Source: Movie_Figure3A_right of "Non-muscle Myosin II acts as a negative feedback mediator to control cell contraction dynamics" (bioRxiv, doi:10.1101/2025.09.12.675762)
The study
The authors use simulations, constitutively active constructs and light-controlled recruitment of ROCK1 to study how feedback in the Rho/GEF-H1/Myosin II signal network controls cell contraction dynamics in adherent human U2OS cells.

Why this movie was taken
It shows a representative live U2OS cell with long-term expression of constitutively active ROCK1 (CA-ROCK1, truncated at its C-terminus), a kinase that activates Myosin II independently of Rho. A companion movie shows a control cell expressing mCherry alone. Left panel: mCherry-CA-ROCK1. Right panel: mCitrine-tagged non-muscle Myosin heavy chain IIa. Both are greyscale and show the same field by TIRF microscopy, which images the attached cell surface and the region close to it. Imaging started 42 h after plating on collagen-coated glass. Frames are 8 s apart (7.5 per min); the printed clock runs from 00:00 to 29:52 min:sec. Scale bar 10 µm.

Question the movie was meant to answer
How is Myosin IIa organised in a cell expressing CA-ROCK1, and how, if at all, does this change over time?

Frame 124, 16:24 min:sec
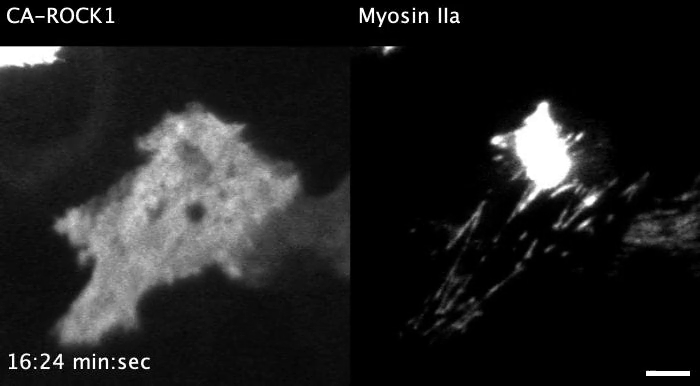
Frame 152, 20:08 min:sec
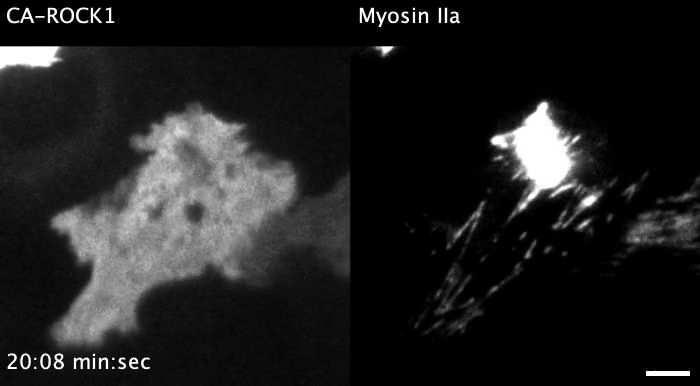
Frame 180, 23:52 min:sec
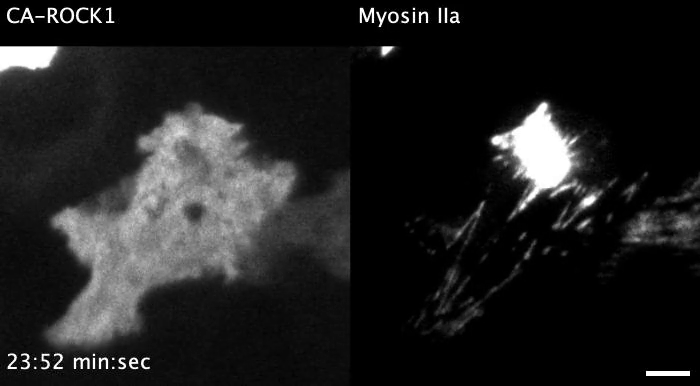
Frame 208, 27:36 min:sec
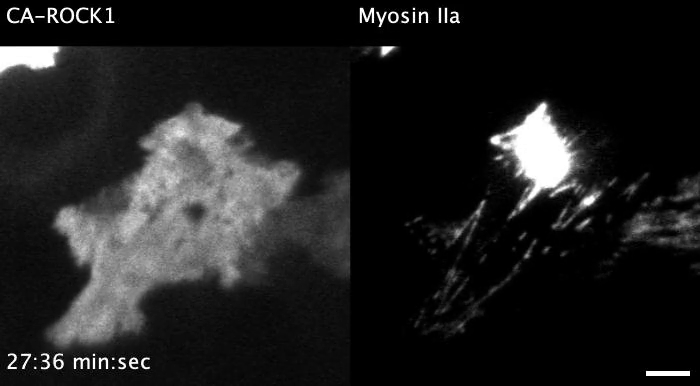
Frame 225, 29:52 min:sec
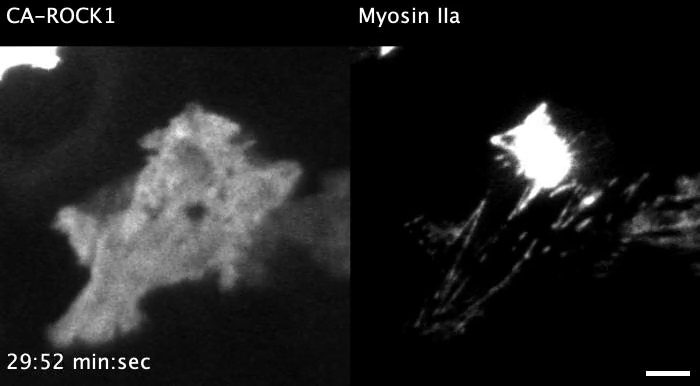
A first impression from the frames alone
Myosin appears at an anchored corner only after it has spread and the adjoining edge has lost close contact. Seen: the corner is nearly free of bright myosin for the first half. It broadens at around 17-20 min while the stretch beside it retreats, then gains puncta near its tip and a patch toward the body by 22-30 min. CA-ROCK1 there rises far less than myosin, according to earlier measurements. Inference: as the neighbouring stretch lets go, load may shift to this corner, where adhesion growth or local Rho activity captures filaments. Local control of myosin would then survive despite global kinase activity, contrary to a simple picture in which CA-ROCK1 replaces all spatial regulation.

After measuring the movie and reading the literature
Late myosin build-up in a spreading cell corner
In one cell whose myosin-activating kinase is always on, one corner spread over the glass and about 6-13 minutes later filled with small, nearly stationary myosin spots and a patch, although the first spots came earlier and the cause was not measured.

What cannot be said comes first: this is one corner in one cell, with no adhesion, actin, Rho or load marker and no perturbation. Cause is untested.

The late rise itself is real. The adjoining upper edge loses TIRF signal and is half-way down at frame 86; the corner tip spreads over the same period (half at 87) and its lower side fills in around 126. Bulk myosin reaches half its rise only at frames 167-183. Pixels covered throughout gained myosin fourfold in displayed grey levels while CA-ROCK1 fell slightly, so this is not extra membrane or closer contact. Tail and central myosin fell meanwhile, and the CA-ROCK1 panel is stable to 0.1 pixel.

"Only after" needs correcting. The first persistent puncta start at frames 87 and 95, at the still-spreading tip and on a knob that fills in later, and the corner's base held faint myosin from the start. About three quarters of the myosin panel is clipped to black, so earlier faint filaments may be hidden.

The likeliest account is maturation of a newly attached area. Nascent myosin puncta behind U2OS lamellipodia are established, and in the control cell 6 of 6 newly covered regions carry more myosin 8 minutes later, though the membrane marker also rises and only 4 of 6 stay clearly higher. Two measurements count against a simple version. First, in the CA-ROCK1 cell only 1 of 4 usable newly covered regions, the corner, retains myosin; a tail region rises transiently under a stricter mask. Second, these puncta barely move, whereas the published ones flow rearward. A local cue is therefore inferred, not shown. Load transfer is weakly supported: edge loss and spreading coincide, bulk myosin follows about 13 minutes later and the neighbouring fibre dims. The full sequence was not found in 2 other myosin movies; the second CA-ROCK1 movie is too affected by glare and background to count.

Persistence of spatial control under CA-ROCK1 is not new. The paper reports peripheral GEF-H1 pulses, and the same laboratory showed that membrane-recruited CA-ROCK1 does not recruit myosin. Load-dependent myosin assembly was proposed in 2012. The Fig. 3A kymograph line crosses this corner and edge: redrawing it reproduces the retreating-edge wedge, while the corner's myosin is invisible at published contrast. The text passages found do not mention it; Figs 2 and S1 do not show this cell.

This is a modest new case of known behaviour. Paxillin and Rho imaging at several spreading corners, without background clipping, would decide.

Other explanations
(1) Load shifts to the corner when the neighbouring edge lets go: ~12%. For: edge loss starts first (10% at f29). Against: tip spreading is half-way at the same time (f87 v f86), bulk myosin follows ~13 min later, and the adjacent thick fibre loses myosin (75 to 42; intensity is not tension). Load was not measured.
(2) Local Rho/GEF-H1 activity surviving at the periphery: ~12%. For: peripheral GEF-H1 pulses in 29% of CA-ROCK1 cells; unequal gain among newly covered regions. Against: slow rise, not pulses; no Rho sensor in this cell.
(3) Filaments splay or redistribute from the thick fibre: ~10%. For: the patch abuts the fibre, which dims. Against: most fibre loss (75 to 56) precedes f70, the patch rises after f165; tip puncta appear in place.
(4) TIRF height, focus or display effect: ~5%. CA-ROCK1 falls in always-covered pixels while myosin rises; clipping could sharpen the onset, not produce the rise.

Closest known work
NEAREST, PMC3978067 (passages opened): U2OS; nascent myosin II puncta ~0.6 um wide first appear near the lamellipodium-lamellum boundary, then flow rearward. Same: new puncta behind a spread edge. Differs: no CA-ROCK1; ours barely move. Left as new: only that this also happens at one corner of one CA-ROCK1 cell, late and persistently, while 3 other usable new areas do not retain myosin.
PMC3396643 (passages opened): REF52 fibroblasts after blebbistatin; proposes load-dependent NMII polymerisation at focal complexes. Same: the first reader's idea. Differs: drug washout, adhesions and EM.
PMC13646499 (passages opened; same laboratory): CA-ROCK1 recruited to the membrane does not recruit myosin, full-length ROCK1 does. Same: CA-ROCK1 position alone does not set cortical myosin. Differs: optogenetic.
PMC10724141 (passages opened; same laboratory): Rac at protrusion, Rho in retraction. Differs: no CA-ROCK1.
PMC2797395, PMC11378911: abstract openings only; myosin isoforms in lamellipodia extension; Rho-driven myosin in retraction.

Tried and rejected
Global drift, gain or focus change; membrane or CA-ROCK1 rise as the cause; duplicate frames; migration of tip puncta from the fibre; a rule that any newly covered area retains myosin (1 of 4 usable regions); Movie 3H as a repeat (background and glare). Pooled control-cell lag curve replaced by the per-region count in a check.

